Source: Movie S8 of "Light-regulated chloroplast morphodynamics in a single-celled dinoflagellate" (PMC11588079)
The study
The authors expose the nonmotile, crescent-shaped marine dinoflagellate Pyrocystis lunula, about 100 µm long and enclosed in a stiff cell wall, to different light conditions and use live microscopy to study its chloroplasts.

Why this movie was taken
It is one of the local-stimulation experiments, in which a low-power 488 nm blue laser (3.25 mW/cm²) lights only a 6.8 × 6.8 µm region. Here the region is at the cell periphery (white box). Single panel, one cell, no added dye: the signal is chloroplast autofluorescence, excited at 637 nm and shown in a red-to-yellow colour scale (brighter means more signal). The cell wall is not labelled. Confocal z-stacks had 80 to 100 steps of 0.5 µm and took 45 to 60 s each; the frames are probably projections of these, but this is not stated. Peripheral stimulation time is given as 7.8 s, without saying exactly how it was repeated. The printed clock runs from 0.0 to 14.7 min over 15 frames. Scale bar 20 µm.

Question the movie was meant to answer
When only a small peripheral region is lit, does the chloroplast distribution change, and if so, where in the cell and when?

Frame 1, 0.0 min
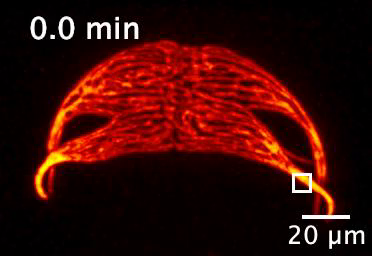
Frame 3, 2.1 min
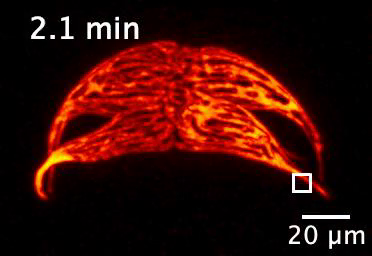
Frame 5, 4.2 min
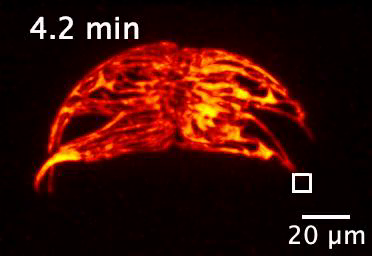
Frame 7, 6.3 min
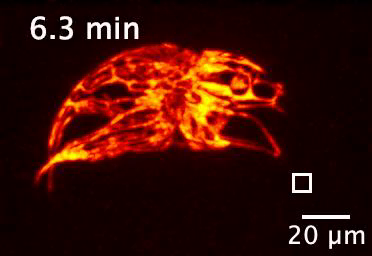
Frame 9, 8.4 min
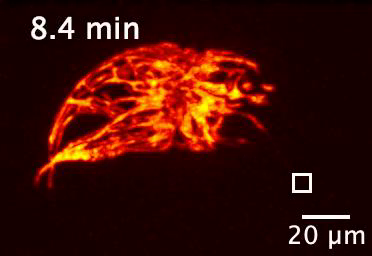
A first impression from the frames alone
Plastids lying beyond the spot retreat inward across the light instead of staying in the dark tip. Seen: at 0.0-1.1 min the inner bundle extends past the spot into the horn tip. At 2.1 min a thinned end still lies beyond the spot, at 3.2 min a faint end lies at it, and by 4.2 min both spot and tip are empty. No plastid pool is stranded on the far side. Inference: the direction of movement is set by the cell's axis (toward mid-cell), not by the local light gradient, because a rule of leaving the light by the shortest path would leave the tip plastids in place or push them outward. The light would then act as a trigger, with direction supplied by polarised tracks or by pull through connected strands.

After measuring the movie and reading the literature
Chloroplasts retreat to mid-cell, wherever light falls
In three of three lit spots near the cell edge (two cells of one alga), chloroplast strands on the outer side of the spot slid inward through the spot position toward mid-cell, which fits the paper's own conclusion that movement is toward the cell centre wherever the light falls.

The first reader saw that chloroplast strands beyond the lit spot, out in the horn tip, end up on the inner side. This is real. Signal beyond the box falls from 135 to 118, 31, 3.5 and 0.6 over five frames, against 3-6 in an equal empty area, and the outer end of the strand moves from at least 60 µm to about 53, 42 and 32 µm along the horn, passing the box at 32-45 µm. The outer bundle, which misses the box in projection, retracts too. So half the cell contracts; this is not a local escape.

It happened in 3 of 3 peripheral-spot events, in two cells. In Movie S9 a tip crosses the first box; at the second, far-side material persists until that side is lit, then empties to zero. A dim waist on the last thread moves inward, so that strand did not just fade. Movie S10 is the deciding case: with the spot at mid-cell, extents shrink toward the light in 12 of 12 sectors (one cell). Movement to the cell centre fits all four spot events; movement away from light does not.

Several measurements weaken the contrast. The unlit horn tip in the main movie also thins strongly, although its end hardly moves. Display signal is not conserved late in the movie. The stimulus lasts 7.8 s against stacks of 45-60 s, repetition not stated, so strands may pass the spot while it is dark. No light map shows the tip is dark. Without S10 the inference would be weak.

What sets the direction is untested. Pull through connected strands and movement along actin tracks both fit. One S10 piece looks separate while moving in, but a faint link remains at low thresholds, so it does not exclude pull. The paper's drug test shows that actin is needed, in whole populations and not with a local spot.

The conclusion is already printed: the network moves to the centre irrespective of stimulus location, away from a peripheral spot and toward a central one, perhaps through an inherent bias to the centre. Fig. 4A appears to show this very cell, with the bundle beyond the square at 0 min and gone later. Only the remark on far-side plastids is unstated. In green plants, by contrast, direction is described relative to the light. A sound observation, with little left as new.

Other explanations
(a) Loss of fluorescence in place (bleaching, focus): about 4%. For: tip thins and dims; display rescaled; half total falls late; unlit tip thins too. Against: ordered inward shift of the end, travelling waist in S9, brightening inside, steady unlit half. (b) Scattered or out-of-focus blue light lights the whole tip, so it is no dark refuge: about 35% that it contributes; untestable here. It weakens the inference from S8 and S9, but cannot explain S10. (c) True movement away from local light: about 5%. For: near-side plastids move away from the spot. Against: far-side material in 3 of 3 peripheral events and strands in 1 of 1 central event go the other way. (d) Far-side plastids dragged by connected strands: about 50% as main mechanism, compatible with a centreward rule. For: continuous thread in S8 frame 3; dim links in S9 (15-24 against background 6) and in S10, where the 'separate' piece joins the network at display thresholds 36, 12, 8, 44 (piece maximum 478-509, background 0). Against: the S10 link is very faint in frames 7-8. (e) Geometry: the closed horn offers nowhere outward to go; staying in place remained possible. (f) 637 nm imaging or spontaneous contraction: about 5%. For: unlit tip thins. Against: S9 material beyond box 2 stays until that side is lit.

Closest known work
PMC11588079 (opened; source): nearest. Same rule of centre-directed movement regardless of spot position, same trigger idea, apparently the same cell in Fig. 4A. Left as new: only pointing out and measuring material on the far side of the spot. PMC4853393 (opened, passages; review of green plants): chloroplasts move toward weak and away from strong light using cp-actin; no fixed cell centre as target in the passages read. PMC12812097 (opened, abstract passage; Marchantia): weak blue light attracts chloroplasts to the irradiated area, or repels them in the cold, so direction is relative to the spot. PMC12086157 (not opened, abstract; Chara): local intense light bleaches and releases chloroplasts, a different process. Heimann et al. 2009 on P. lunula is cited by the source but was not read.

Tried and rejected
Optical flow as a direction map: recovered a 4 px test shift but found almost no moving pixels in main frames 1-3, and in S10 frame 2 its 15 conflict pixels pointed the wrong way; unused. Summed intensity as mass balance: not conserved, used only against bleaching. First arc profile was broken by box lines, redone. Complete separation of pieces in S9 and S10: rejected, dim signal remains. Unlit tip as a clean no-change control: failed, it thins as well. The rise beyond S9 box 2 before its stimulus (34 to 63) is unexplained, possibly drift or redistribution. Unlit wing in S9 could not be tracked before frame 9 as it leaves the image. Literature searches gave no closer match.

